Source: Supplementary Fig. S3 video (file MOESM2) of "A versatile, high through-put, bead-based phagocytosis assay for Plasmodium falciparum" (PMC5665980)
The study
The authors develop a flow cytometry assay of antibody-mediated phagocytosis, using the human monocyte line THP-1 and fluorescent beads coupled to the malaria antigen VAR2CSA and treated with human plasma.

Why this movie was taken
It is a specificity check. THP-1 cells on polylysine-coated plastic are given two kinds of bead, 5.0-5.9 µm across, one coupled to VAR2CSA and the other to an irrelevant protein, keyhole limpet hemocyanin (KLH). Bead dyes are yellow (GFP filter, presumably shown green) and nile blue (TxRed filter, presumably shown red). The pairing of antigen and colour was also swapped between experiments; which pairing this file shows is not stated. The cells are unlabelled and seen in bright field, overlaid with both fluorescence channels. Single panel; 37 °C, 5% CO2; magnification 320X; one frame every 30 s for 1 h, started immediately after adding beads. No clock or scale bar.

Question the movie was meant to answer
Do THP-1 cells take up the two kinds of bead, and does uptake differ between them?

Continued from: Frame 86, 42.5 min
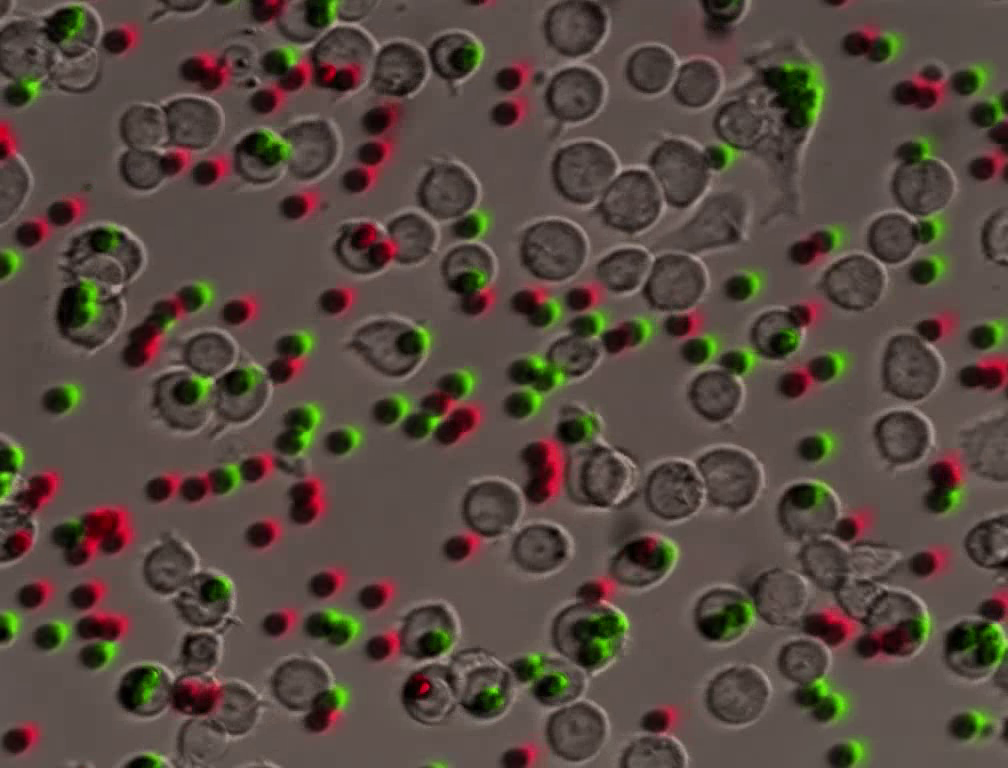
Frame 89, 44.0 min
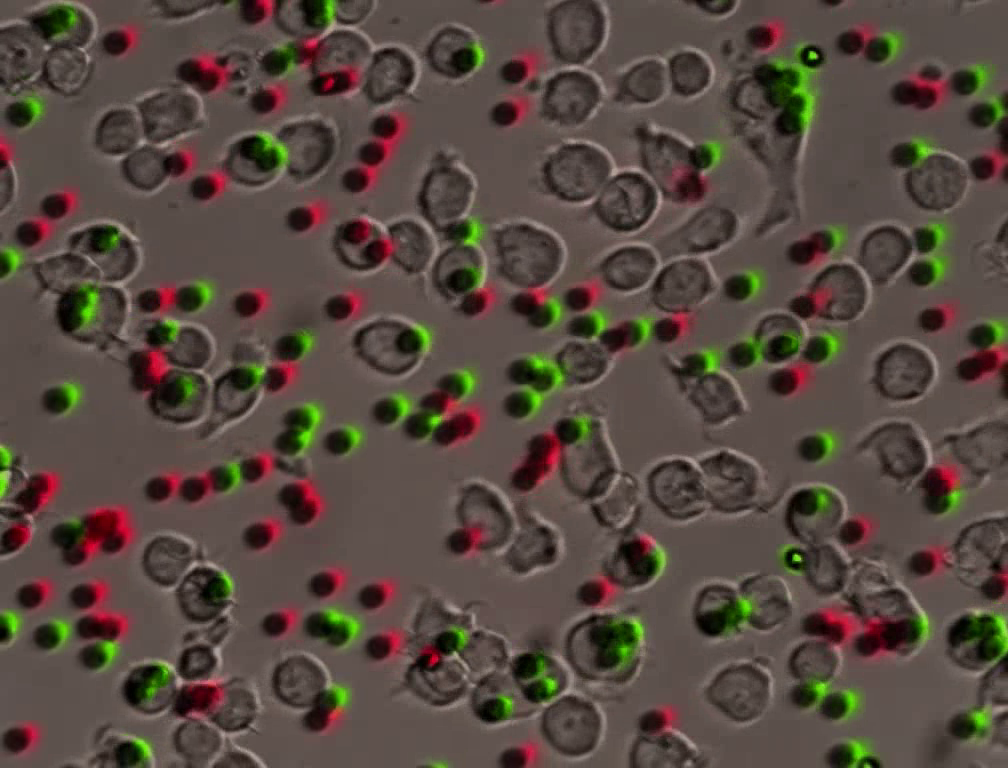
The THP-1 cells are in a burst of movement: many previously round cells, empty or loaded, put out ruffles and points. Below the line of beads right of centre, an empty cell extends a narrow projection that reaches a GFP-filter bead by 43.5 min, and the bead moves toward the cell by 44 min. This reach-and-pull probably reflects actin-driven extension, then retraction after receptor binding; the bead is not yet inside.

Low in the centre, a loaded cell takes the bead at its margin within its outline by about 43.5 min and rounds up around both. The cell beside the nile blue cluster elongates along its GFP-filter bead, which stays at its tip, so closure remains unproven.

The nile blue bead over the crowded low-central cell shifts to the cell's edge, favouring surface attachment over engulfment. Another, blurred over a cell in the upper central group, has just settled. The mixed-load cell still keeps both beads.

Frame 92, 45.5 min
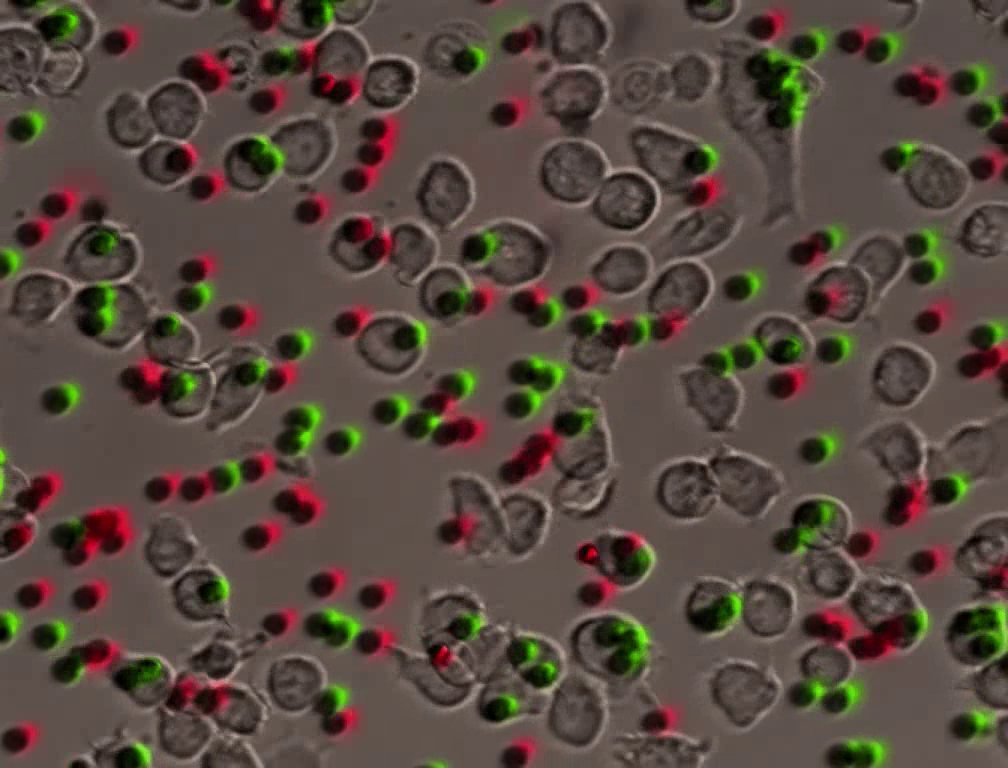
The THP-1 cells remain in an active phase, and one gives the clearest nile blue capture so far. The lowest cell of an empty trio in the upper left advances over a bead it had been touching, bringing it within its outline by 45 min. The bead barely moves and stays in the cell's focal plane, so this looks like membrane advancing around it rather than a bead settling on top. Right of centre, another empty cell reaches a nile blue bead at about 43 min and overlaps much of it by 45.5 min. Uptake without specific antibody therefore seems possible, though less frequent.

GFP-filter captures continue. In the central group, a large empty cell extends toward a bead between its neighbours and has it inside its leading tip by 45.5 min. A cell in the left cluster gathers its marginal bead by 45 min, and one in the upper central group draws one into its tip while a freshly settled nile blue bead stays outside.

The reach-and-pull right of centre holds without progressing: the projection retracts, but the bead it drew in by about 3 µm stays against the cell's margin. Grip and enclosure are evidently separate steps.

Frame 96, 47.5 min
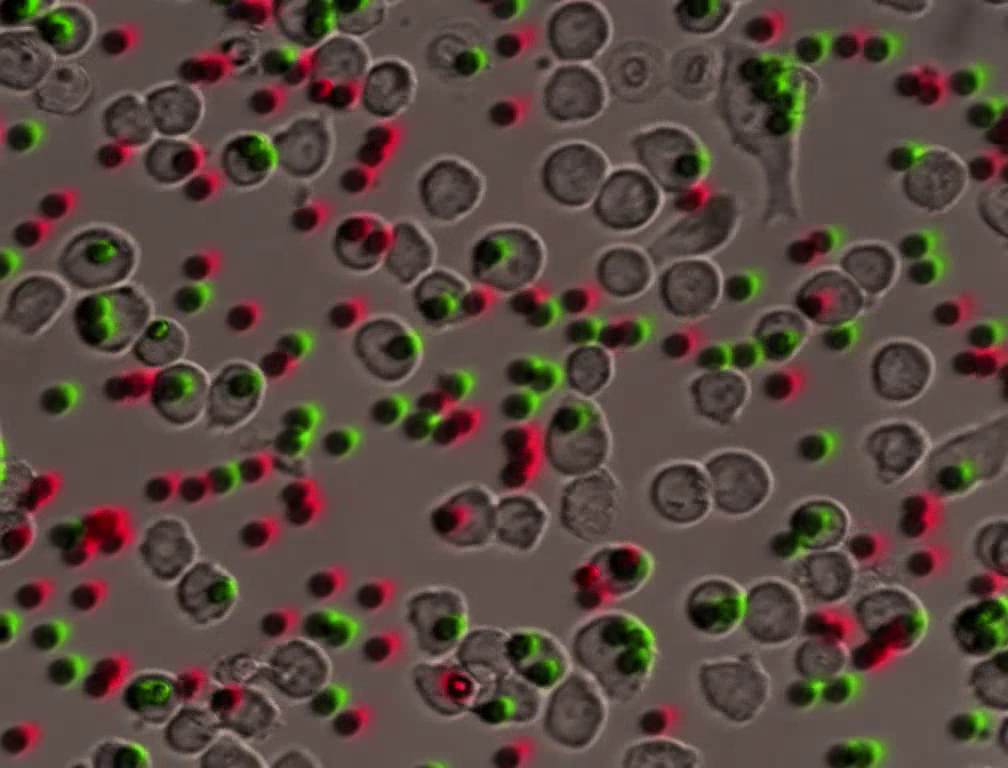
Many THP-1 cells are pulling their ruffles back and rounding up, and GFP-filter beads captured earlier travel with them. In the central group, the cell that had a bead in its leading tip draws it deeper as it rounds. The cell beside the nile blue cluster, which had stretched along its GFP-filter bead, also rounds with that bead within its outline by about 47 min and leaves the cluster outside. Both support uptake rather than brief grip.

The sharpest choice comes at the right edge. A broad, spread cell takes the GFP-filter bead at its margin within its outline between 45.5 and 46 min and keeps it there, leaving adjacent nile blue beads outside. Its neighbour meanwhile withdraws from those nile blue beads. Such quick coverage probably reflects a thin actin-driven lamella passing over an opsonised surface.

Nile blue uptake also gains support: the left cell of a pair low in the centre rounds around a bead at its margin, enclosing it within its outline by 47.5 min; the cell right of centre draws its own further in, and the upper-left cell keeps its bead. The nile blue bead over the crowded low-central group shifts inward but stays at a different focus, so it probably still rides on top.

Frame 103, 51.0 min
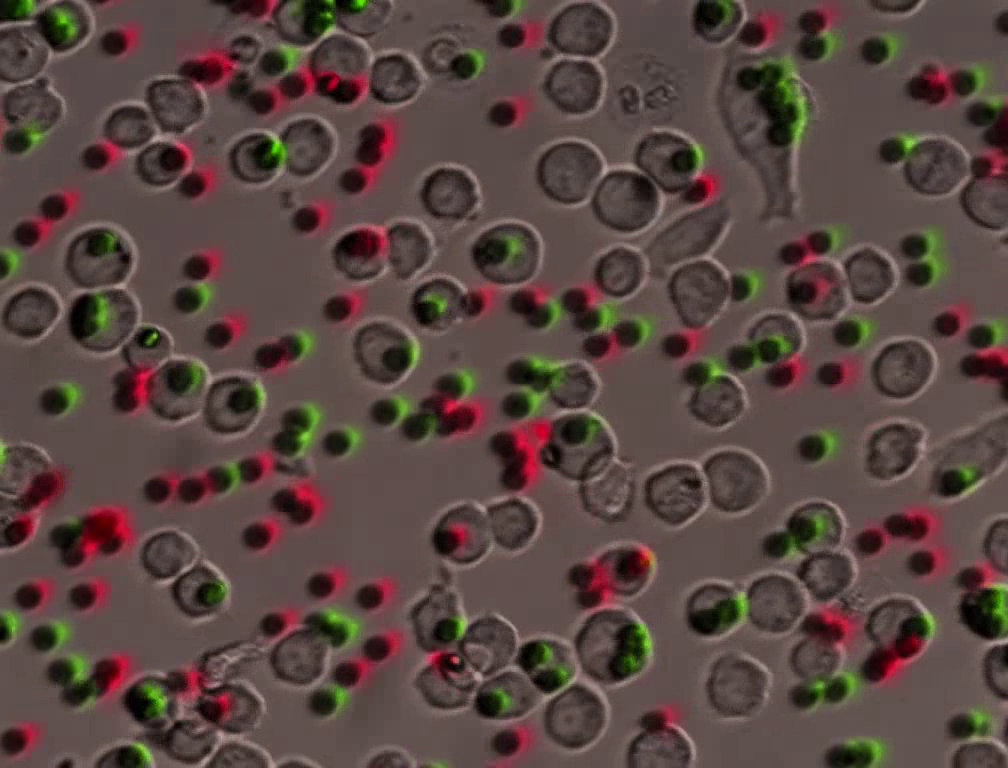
Many THP-1 cells are consolidating earlier captures: they round up with beads held inside, while few clear new captures appear. Retention through rounding is what closed phagosomes should show. It holds for GFP-filter beads and for several nile blue cases: the upper-left cell, the left cell of the low-central pair, the cell right of centre and the left-of-centre cell that carries two. A lower-left cell also now holds a nile blue bead within its outline. In the first mixed-load cell, the two dye signals come to overlap by 50 min, probably because its beads shift over one another as it rounds. In the second, at the lower right, the nile blue bead straddles the cell's edge in line with others, so it may be attached rather than engulfed.

Right of centre, the cell that pulled in a GFP-filter bead still holds it at its margin without enclosing it.

Nile blue beads are still settling, including one passing onto the edge of the loaded cell beside the nile blue cluster at 51 min, so new overlap need not mean uptake. The bead over the crowded low-central cells slides to a cell border, again favouring surface attachment.

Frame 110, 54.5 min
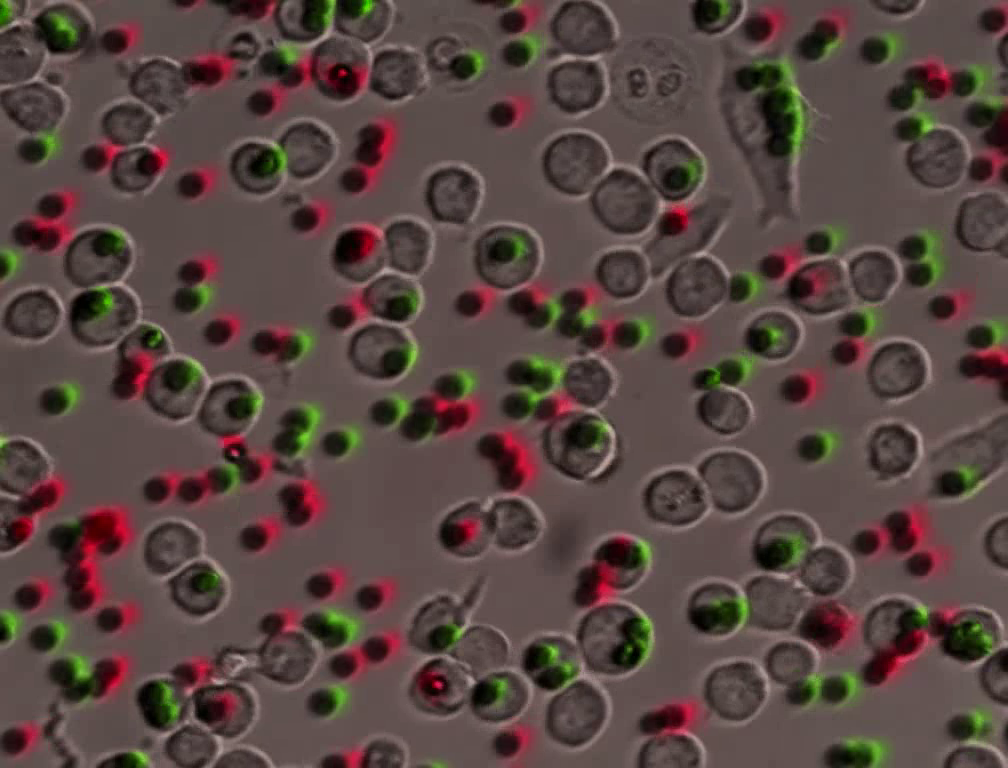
The THP-1 cells make one more rapid, clear capture of a GFP-filter bead while others carry earlier cargo away. At the lower right, an already loaded cell stretches toward a second bead at its margin by 51.5 min, brings it within its outline by about 52 min and rounds up by 53 min. This fits membrane advancing locally around an opsonised surface, with no sign that one phagosome blocks another. The large upper-right cell keeps its bead cluster and now bears thin spikes, probably filopodia or retraction fibres.

A loaded central cell crawls off with its GFP-filter bead, leaving a nile blue bead behind. The nile blue bead that was settling over the cell beside the nile blue cluster is already off it by 51.5 min, so that was never uptake. The upper-left cell, however, moves with its nile blue bead, supporting firm attachment or engulfment. The first mixed-load cell's two signals separate again, confirming that it still carries both beads.

Right of centre, the empty cell has now held its GFP-filter bead at its margin for about 10 min without enclosing it.

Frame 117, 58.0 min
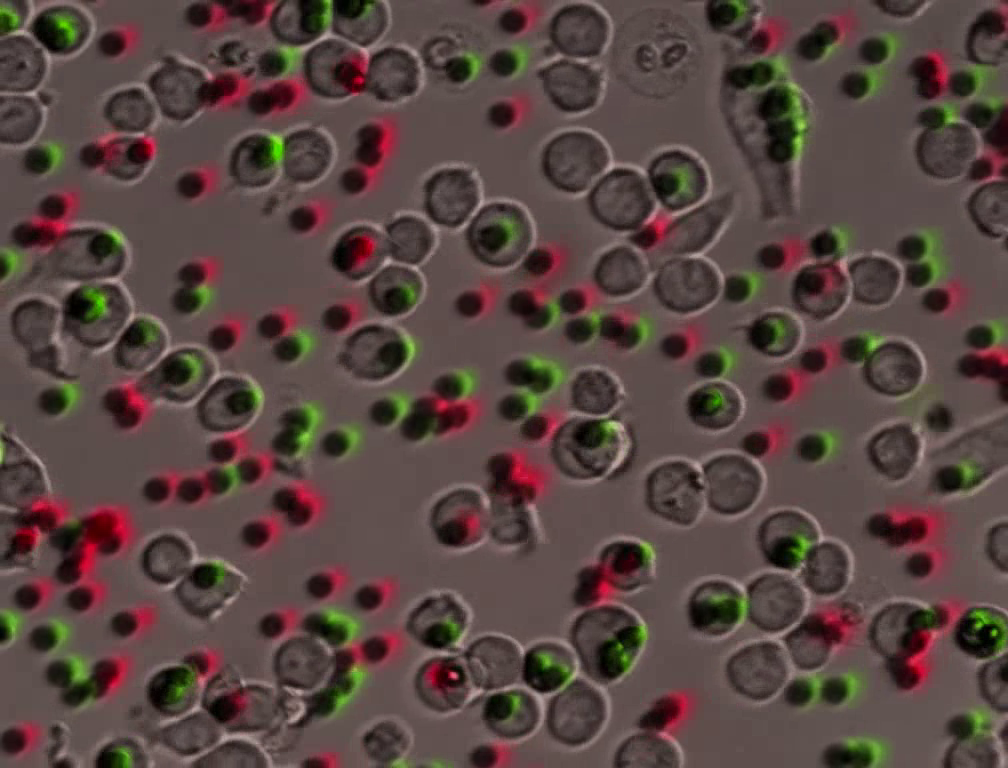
Right of centre, the empty THP-1 cell that pulled a GFP-filter bead to its margin at about 44 min finally captures what appears to be the same bead. The cell narrows toward it by 56 min, has it within its outline by 57 min and then rounds up around it, leaving a neighbouring GFP-filter bead outside. Some 12 min of nearly unbroken contact, then enclosure in about a minute, suggests that starting engulfment was the slow step and actin-driven closure the fast one. In other work, spreading ligands further apart delayed the start of Fcγ receptor engulfment but not its completion (PMC8175083). In the left chain of cells, the small cell that gathered a GFP-filter bead at about 45 min still holds it, now back in the cell's focal plane, as expected of a phagosome.

Nile blue beads give mixed evidence. In the cell near the top that carries two, one slides to its edge, so it was only resting there, while the other stays within its outline. In the low-central pair, the empty cell reshapes as a nile blue cluster comes to overlap its upper side, without clear enclosure; the left cell keeps its bead. Uptake therefore remains strongly biased rather than exclusive.

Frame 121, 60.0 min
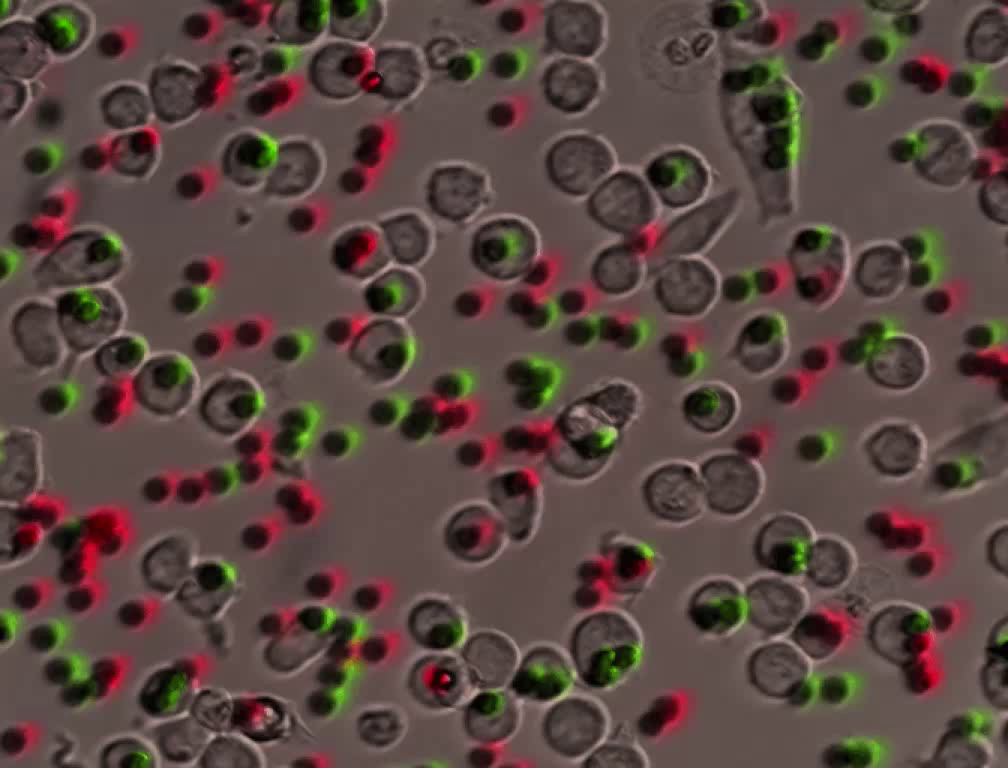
The THP-1 cells end the hour still feeding, and one makes a convincing nile blue capture. In the low-central pair, the formerly empty cell reaches into the nile blue cluster that overlapped it. One bead sits at its tip by 59 min and lies within its outline by 59.5 min, while the rest of the cluster stays outside and spreads apart. Such selective removal suggests membrane closing around one adherent bead, so what looked like mere overlap at 58 min was probably the start of uptake.

GFP-filter captures also continue. Right of centre, the cell that has carried a nile blue bead since about 45 min brings in a GFP-filter bead at its upper end by about 59 min, so it now holds both kinds. In the lower left, an empty cell elongates and overlaps one by 60 min, though closure is unproven.

Both kinds therefore seem to be taken up, with GFP-filter beads strongly favoured. This fits IgG-opsonised VAR2CSA engaging Fcγ receptors plus a weaker, nonspecific route, but only the stated pairing and colour swap could confirm it.

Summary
THP-1 monocytes engulf beads by local membrane extension. In other work, Fcγ receptors drive a cup around IgG-coated particles in 2-3 min, which needs Syk (PMC7948798); receptors, IgG and actin are not visible here. By eye, about three cells hold GFP-filter beads at 0 min, nine at 15 min, 16 at 29.5 min and 30 at 60 min, a fairly steady spread. Typically minutes of contact precede enclosure within about 1-3 min, and many contacts are lost first. Some cells take several beads: one appears to hold two at the start, and others reach four or more. Likely nile blue uptake appears from about 31 min, with its most convincing captures at about 45, 47.5 and 59.5 min. By 60 min about a dozen cells appear to hold nile blue beads, some perhaps only attached, while many cells remain empty. Captured beads usually stay with cells that crawl, stretch or round up, as expected for closed phagosomes.

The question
The movie answers mostly. THP-1 cells clearly take up GFP-filter beads and probably some nile blue beads, so uptake differs strongly but not absolutely. Supply does not explain it: nile blue beads are at least as numerous (about 46 against 38 at the start). At 29.5 min only GFP-filter beads are convincingly inside, and near 38, 46 and 54.5 min cells take or keep one while leaving nile blue neighbours. The paper's companion movie (MOESM1) shows the opposite bias: two separate cells clearly take up nile blue beads and none takes a GFP-filter bead, even one lying long at a cell's margin. That reversal argues against a dye effect and fits the colour swap, with VAR2CSA probably on the GFP-filter beads here, although neither file's pairing is stated. One focal plane cannot always separate engulfed from overlying beads.

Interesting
Contact can be long, but closure is quick: right of centre, a cell pulls a bead to its margin at 44 min, holds it for about 12 min, then encloses it within about a minute. Starting engulfment may be rate-limiting; in other work, ligand spacing changed the delay before engulfment but not its completion (PMC8175083). I am fairly confident of the pattern, not the cause. Varying IgG density or inhibiting Syk, with live actin imaging, would test it.

Likely nile blue captures come late. Two mixed-load cells may have swept in a bead touching a GFP-filter one, as macrophages do with joined coated and uncoated beads (PMC11596049), but previously empty cells took some too. Undifferentiated THP-1 cells are reported to phagocytose only through Fc receptors (PMC3530572), so a little IgG on these beads is as plausible as a nonspecific route. Confidence is moderate. KLH beads alone, with and without plasma, and outside beads stained by an impermeant label would help.

Appetite varies: the large upper-right and right-edge cells gather four or more beads, while others stay empty despite contact. Receptor level, size, differentiation or uneven coating could explain it; the variation is clear, its cause unknown. Single-cell tracking with Fcγ receptor staining and measured bead IgG could separate these.

